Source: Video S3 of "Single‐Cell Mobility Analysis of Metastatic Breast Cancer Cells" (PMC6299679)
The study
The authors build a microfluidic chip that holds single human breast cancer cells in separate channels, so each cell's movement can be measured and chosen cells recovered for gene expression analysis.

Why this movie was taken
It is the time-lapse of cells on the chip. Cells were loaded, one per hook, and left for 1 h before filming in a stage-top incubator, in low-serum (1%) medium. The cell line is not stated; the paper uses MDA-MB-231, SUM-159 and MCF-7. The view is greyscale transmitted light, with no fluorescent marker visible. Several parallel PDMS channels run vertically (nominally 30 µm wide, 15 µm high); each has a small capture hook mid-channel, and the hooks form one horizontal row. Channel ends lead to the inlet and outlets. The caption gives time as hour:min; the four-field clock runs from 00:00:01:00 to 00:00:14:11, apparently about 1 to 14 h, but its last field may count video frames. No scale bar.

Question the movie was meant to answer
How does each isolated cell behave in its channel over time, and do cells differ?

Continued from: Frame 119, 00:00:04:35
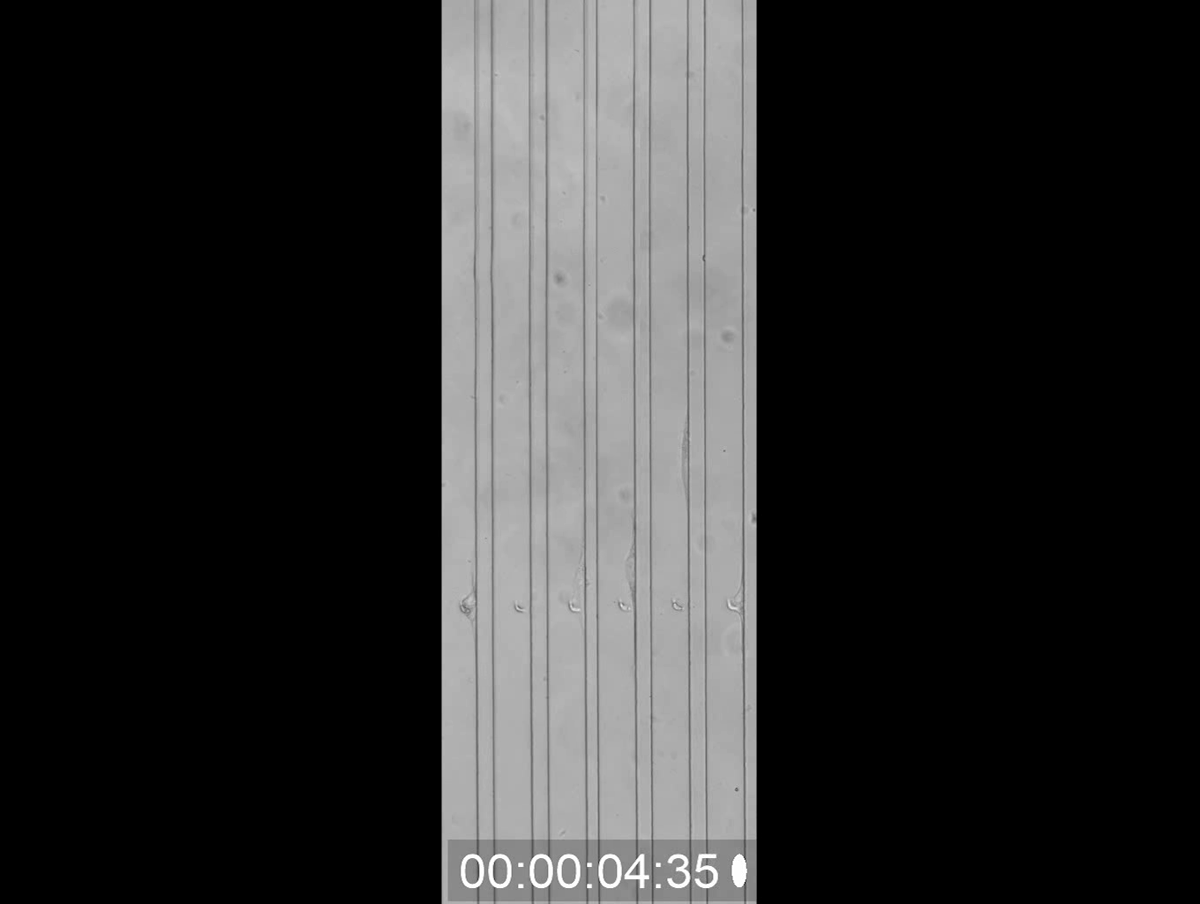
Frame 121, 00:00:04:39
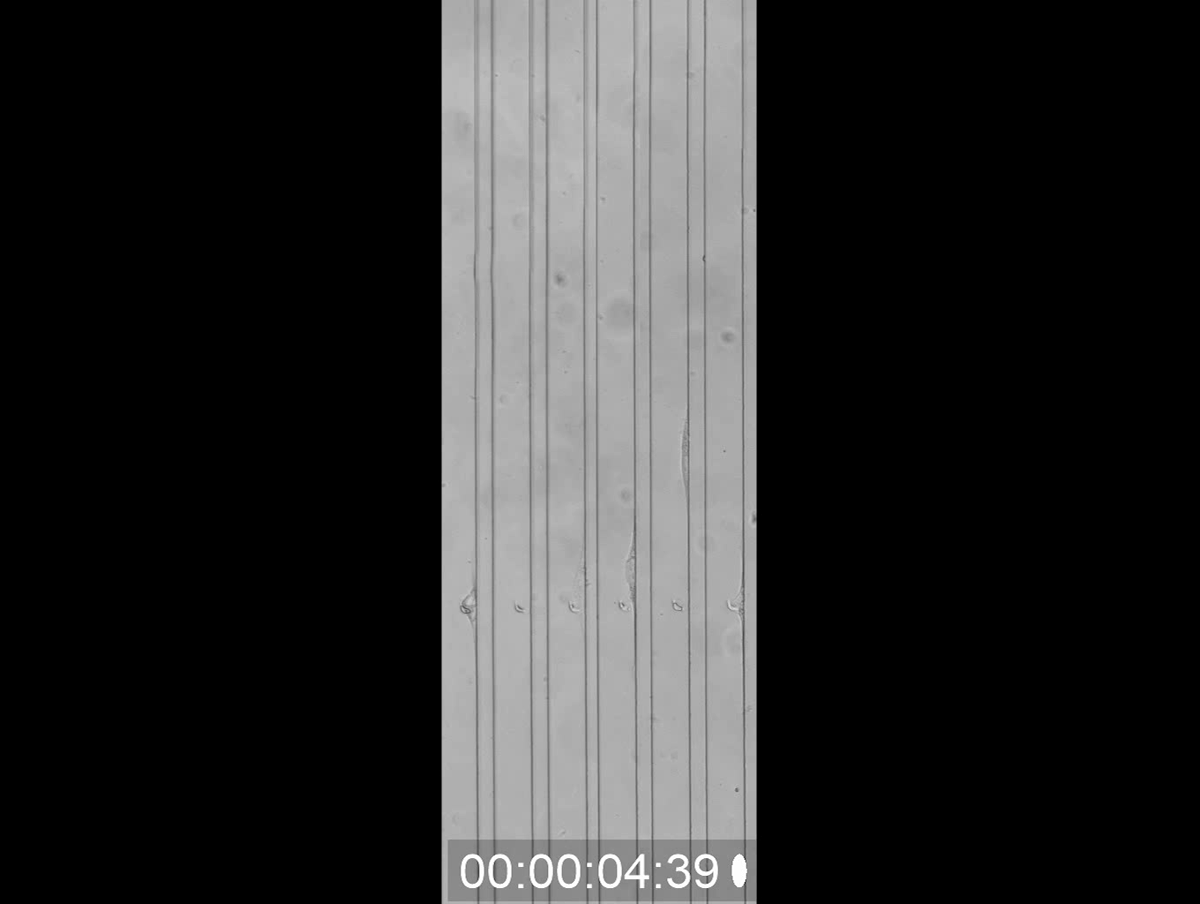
None of the five cells clearly migrates over these four minutes. At the fifth cell's recent pace (about 20 µm in 69 minutes) it would move only about 1 µm, so its unchanged tips don't show a pause. It keeps its spindle shape along the side wall and hasn't slipped back, so its last advance has held so far, probably through adhesions at the new position.

The fourth and fifth cells look more granular and the third fainter, but the hooks and walls change appearance at the same moment, so a small focus shift is the likelier cause than any change in cell thickness or spreading.

The new focus does show more of the last cell: granular material lies against the wall beside its hook, with a short taper below. It therefore probably still straddles the hook, moved up from below but not yet past it.

The first cell stays compact around its hook, and the fourth stays anchored above its own.

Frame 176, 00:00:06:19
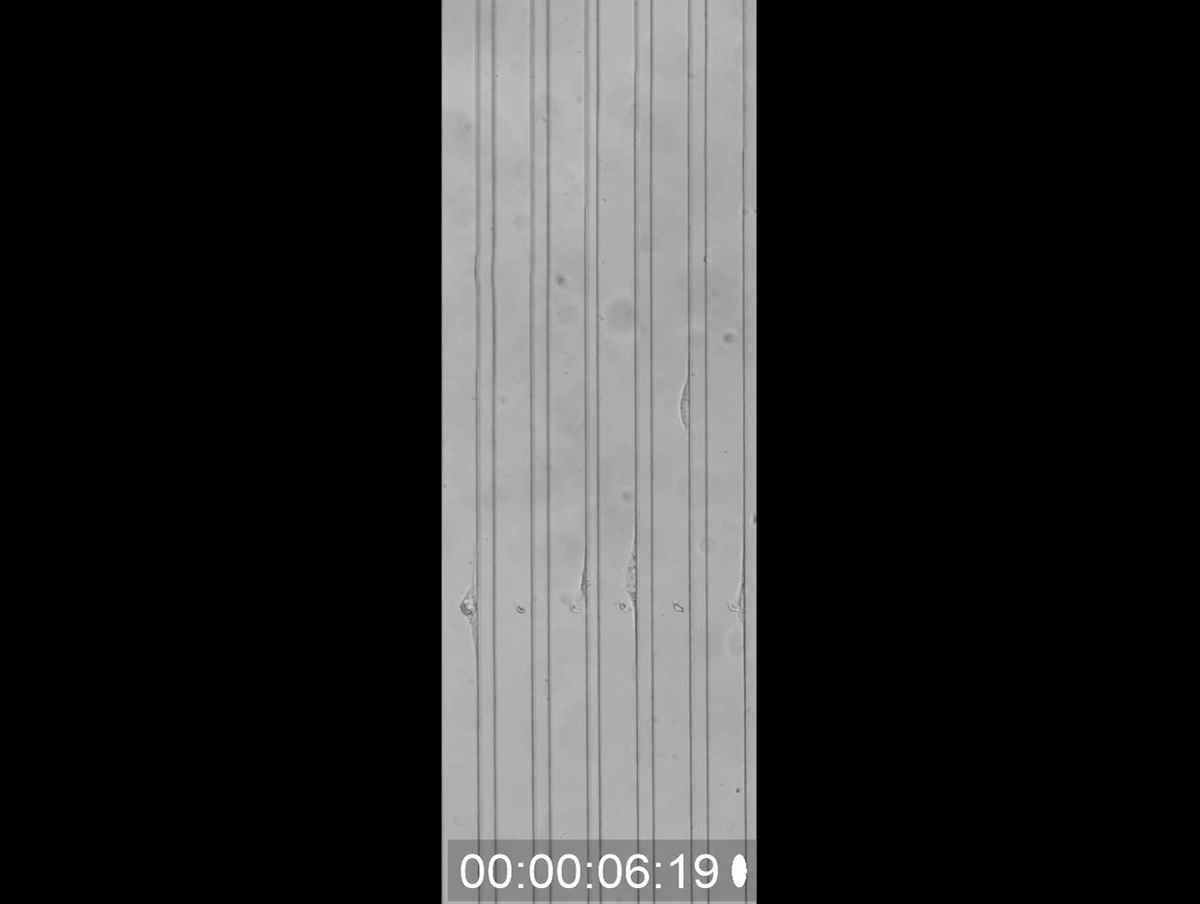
The fifth cell makes another full step up its channel, its body rising by roughly 35–40 µm in 100 minutes, close to the pace of its first advance. Body and front move up first, trailing a long lower taper along the wall. That taper is then pulled in during the last half hour or so, leaving the cell shorter and rounder-bellied. The delay again suggests that rear adhesions outlast the forward movement until actomyosin tension peels them off. The cell has still not reversed.

The third cell has withdrawn the thin part spread toward its hook and gathered against the wall, with a slender upper taper. This strengthens the earlier hint of polarisation, though it has barely travelled.

The fourth cell's body has slipped slightly down while a process extends along the wall below its hook, so its front is probably not fixed. The first cell lengthens its lower taper but keeps its body at the hook, so its earlier contraction was partly reversible. The last cell stays too faint beside its hook to judge.

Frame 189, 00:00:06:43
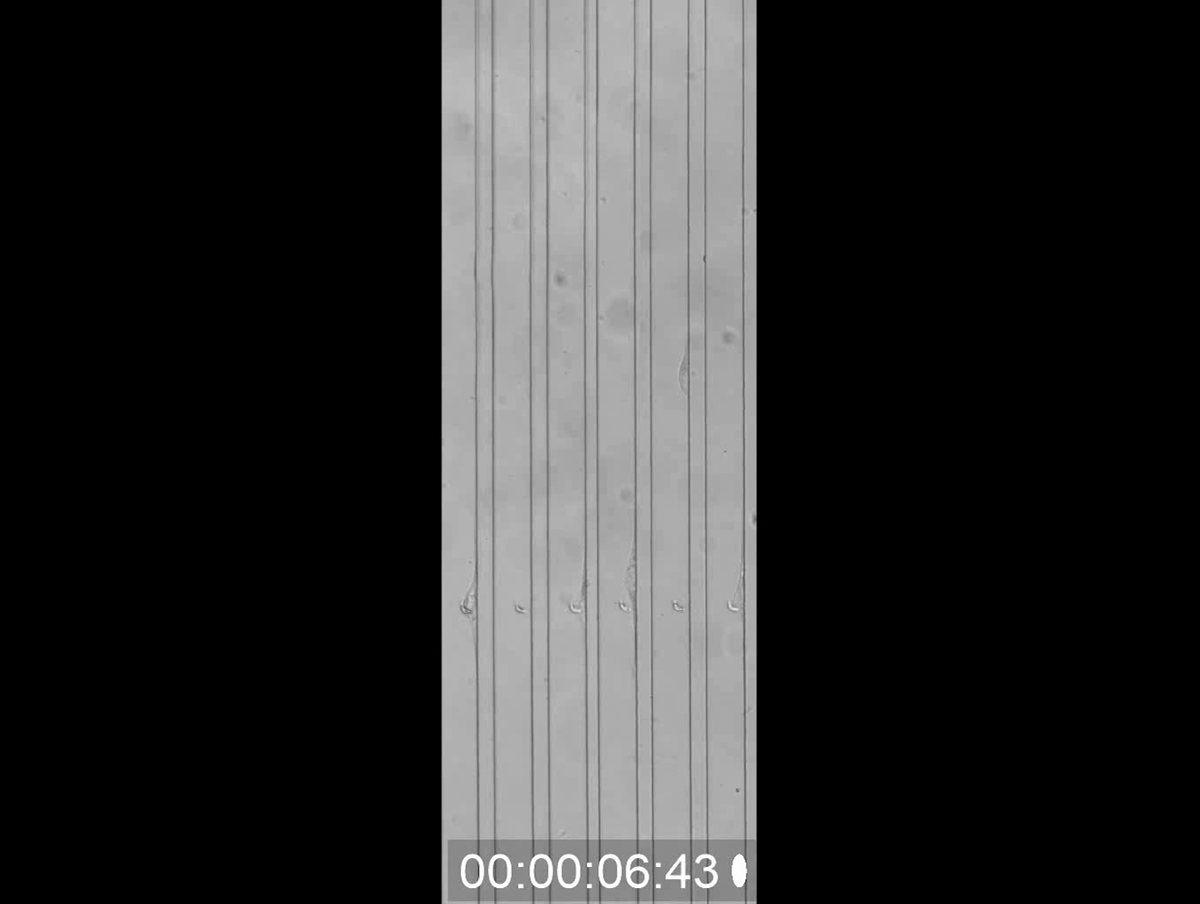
The fifth cell speeds up, climbing roughly 20–30 µm in 24 minutes, about 1 µm per minute and more than double its earlier average pace. Its rear rises quickly over the first eight minutes or so. The front then pushes out along the side wall while the rear slows, and the rear pulls in again in the last four minutes, leaving the cell somewhat shorter. Rear adhesions here probably release almost as fast as the front forms new ones, so actomyosin contraction carries the body forward without the long trailing taper seen before. The gradual rear release I described earlier is therefore not this cell's only mode. Its direction still holds.

The first cell redirects its shape without leaving its hook: the upper taper lengthens and broadens along the wall, while the lower one becomes hard to see. It has probably shifted protrusion upward, though a focus change also dims fine processes.

The last cell now shows a taper above its hook, supporting its upward shift. The third and fourth stay anchored.

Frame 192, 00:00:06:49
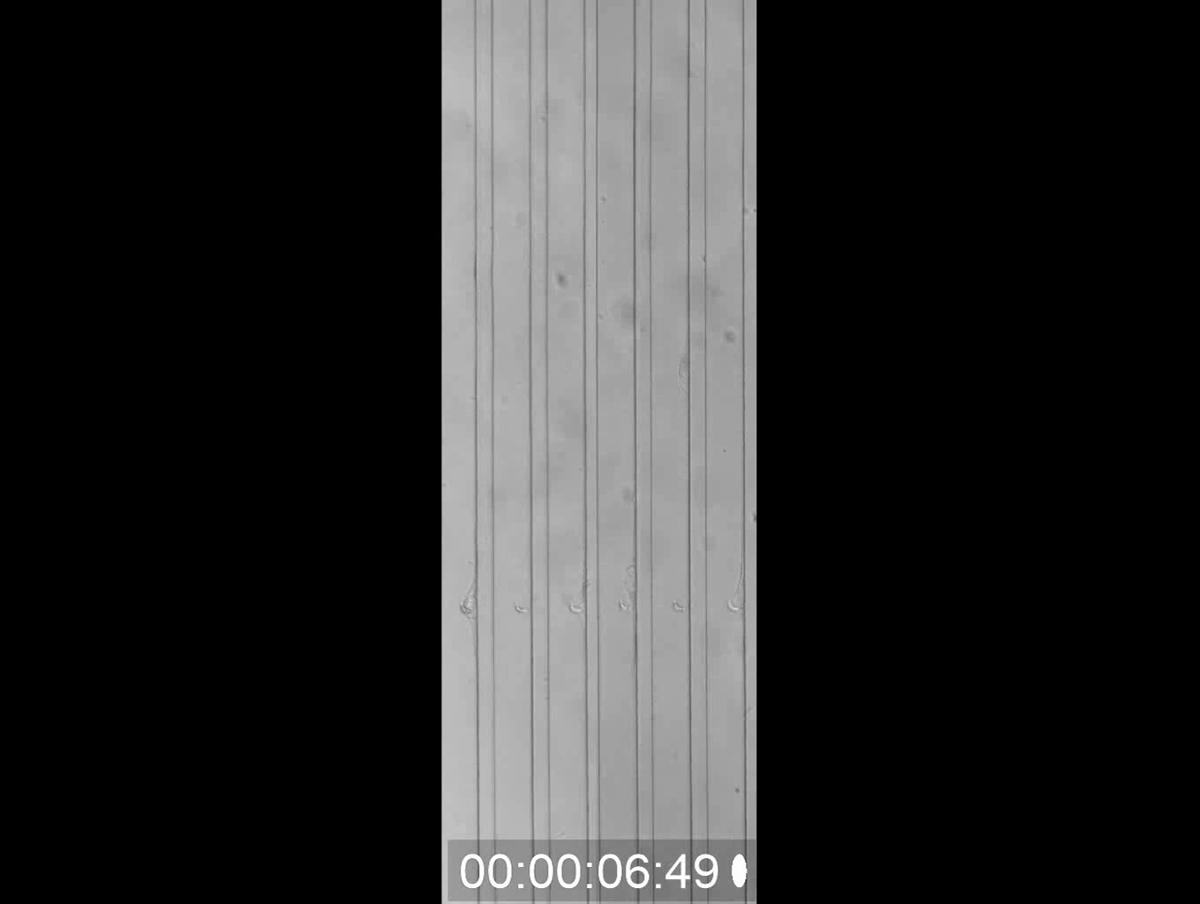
The fifth cell keeps climbing through these six minutes. Its belly and its rear edge rise by roughly 5–7 µm, about what its recent pace of 1 µm per minute predicts, so its burst shows no sign of slowing. The rear moves with the body, leaving no long trailing taper, which again suggests that rear adhesions release about as fast as the front forms new ones. Its upper taper is too faint to tell whether the front advances as well.

The cells fade together at the last moment as lighting and wall contrast shift, so their dimness doesn't show flattening or detachment, and it makes the fifth cell's step accurate only to a few micrometres.

The first cell still has its fine lower taper along the wall as well as the upper one. My suggestion that it had shifted protrusion upward was therefore too strong: it is still stretched both ways across its hook. The third, fourth and last cells also stay anchored, the fourth keeping a faint process below its hook.

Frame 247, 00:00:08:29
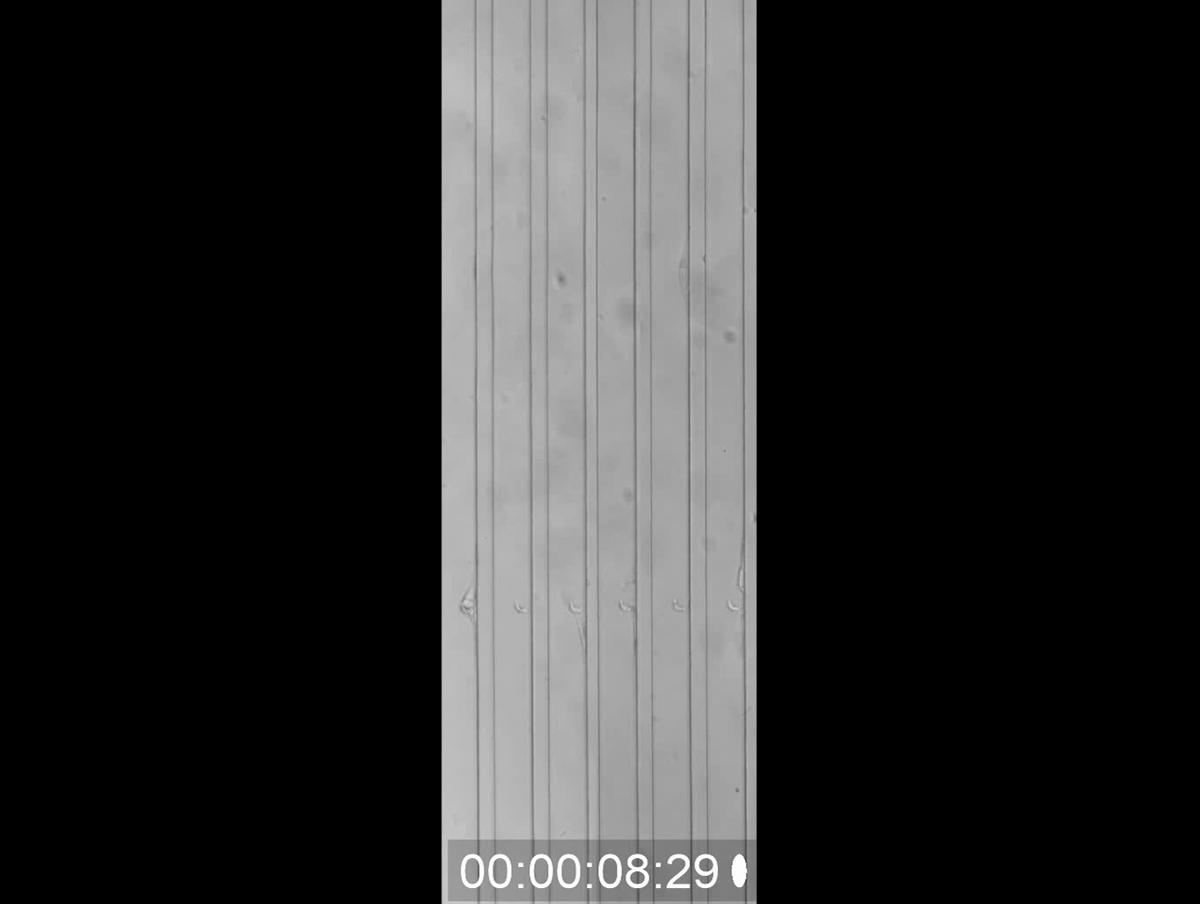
The fifth cell keeps its direction and nearly its speed, climbing roughly 75–80 µm in 100 minutes without reversing. It moves fastest between about 07:20 and 07:40, then gathers into a shorter, blunter body as the rear draws up and the upper tip stalls. In the last quarter hour or so, a long upper taper shoots out along the wall. Actomyosin contraction probably brings the rear in before actin-driven protrusion rebuilds the front.

The third cell reverses polarity gradually. By about 07:10 only a short stub still reaches the wall above its hook, while a process runs down the wall below it; the stub goes between about 07:50 and 08:10 as the lower process lengthens. Its upward polarisation was therefore not a settled direction. The old front probably lost adhesion or protrusive activity while the opposite end took over.

The fourth cell slides back toward its hook: its granular body sinks by roughly 13 µm and its upper taper shortens, while the process below the hook stays on the wall. Upper adhesions probably gave way to tension from that lower anchor.

The last cell now forms a spindle above its bare-looking hook, completing the upward passage left unproven earlier. The first remains anchored with tapers both ways.

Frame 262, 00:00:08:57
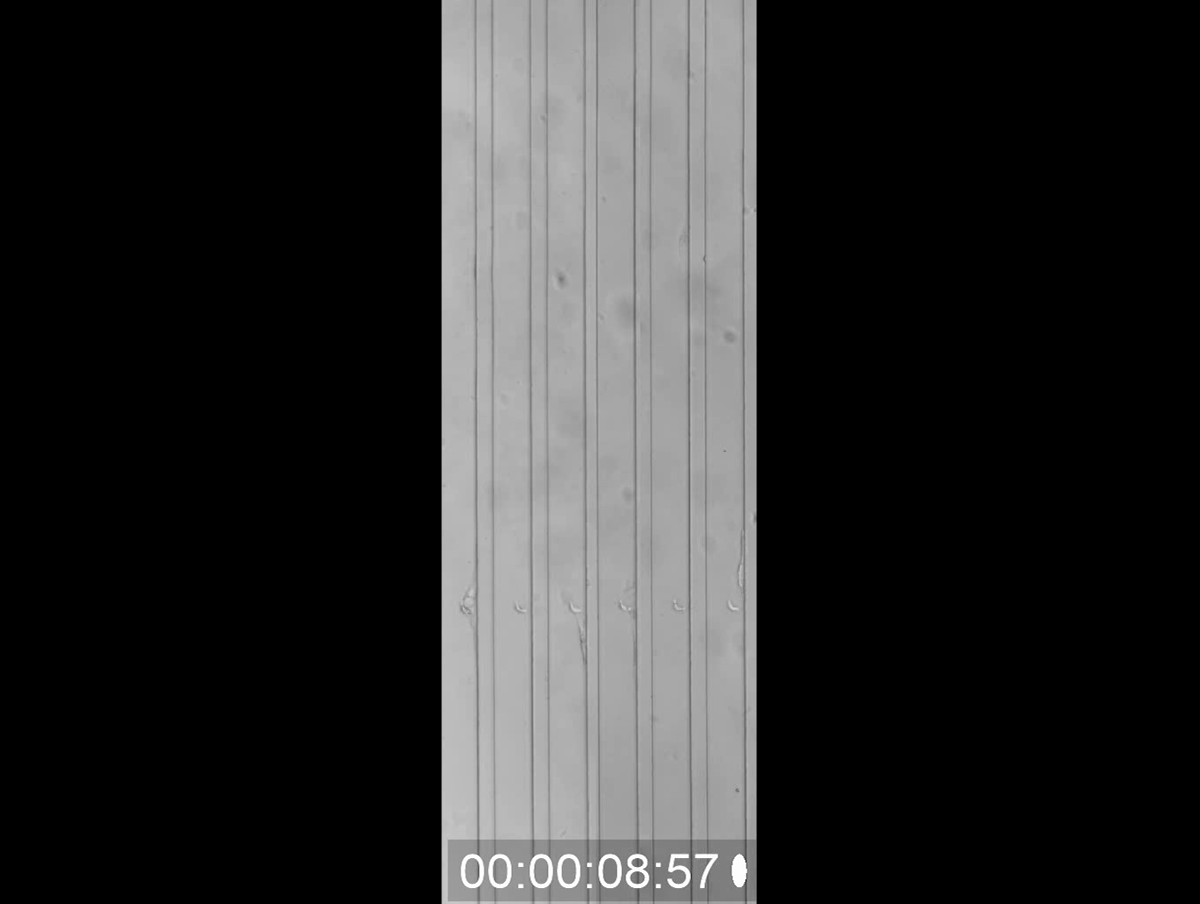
The third cell turns its polarity reversal into real downward movement. Its lower tip advances along the wall by roughly 10 µm in 28 minutes, and its granular, thicker part slides down behind it, leaving only a thin trailing taper toward the hook. This supports the lower end as the new front: adhesions there probably hold while actomyosin tension draws the body after it and the old front becomes the tail. The cell had barely travelled before, so a reversal can precede migration.

The fifth cell still climbs, its faint body rising roughly 20–30 µm. Most of this follows the first ten minutes or so, as the body moves up toward the ground its long front taper had already reached. Its fading outline makes this distance approximate.

The last cell, free of its hook, edges up only a few micrometres and keeps its long upper taper, probably its leading process. The first and fourth stay anchored. Two isolated cells in the same medium therefore now move in opposite directions, which suggests that the chip imposes an axis but no common direction.

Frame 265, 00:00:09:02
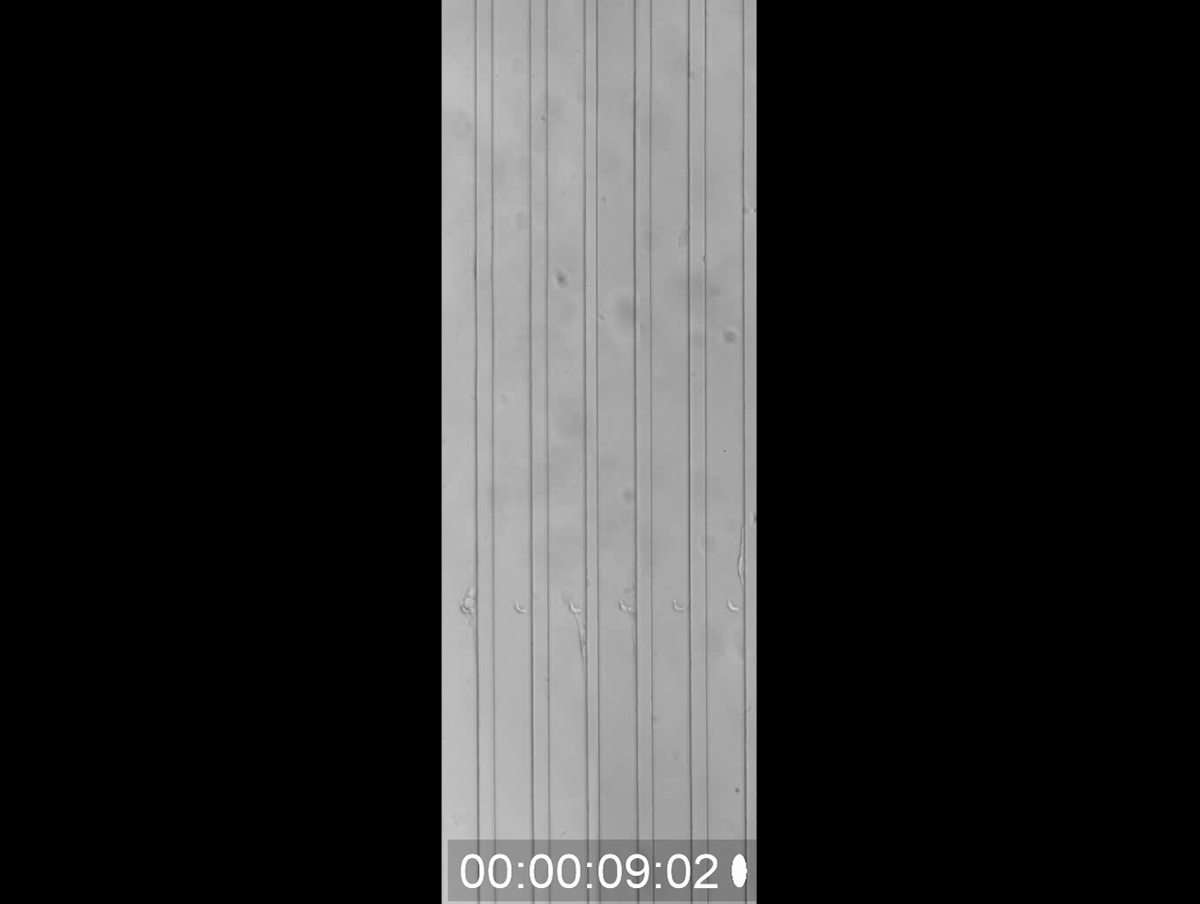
None of the five cells clearly migrates over these five minutes, but the last one may be drawing its body into its front. Its thicker part now reaches several micrometres farther up its leading taper, while its tip gains only 2–3 µm and its rear barely shifts. Actomyosin tension could be pulling cytoplasm forward against rear adhesions that still hold. The change appears only at the final moment, however, when every wall and outline sharpens, so later movement must confirm it.

The third cell keeps its lower front and granular body in place below its hook, with no reversal. At its recent pace it would have advanced only about 2 µm, so this isn't evidence of a pause. The fifth is too faint to measure, and the first stays anchored.

The sharper final image shows the fourth cell's granular body low, just above its hook, with its process still on the wall below. This supports a real slide back toward the hook rather than a loss of visibility, and leaves the cell probably held mainly by its lower end.

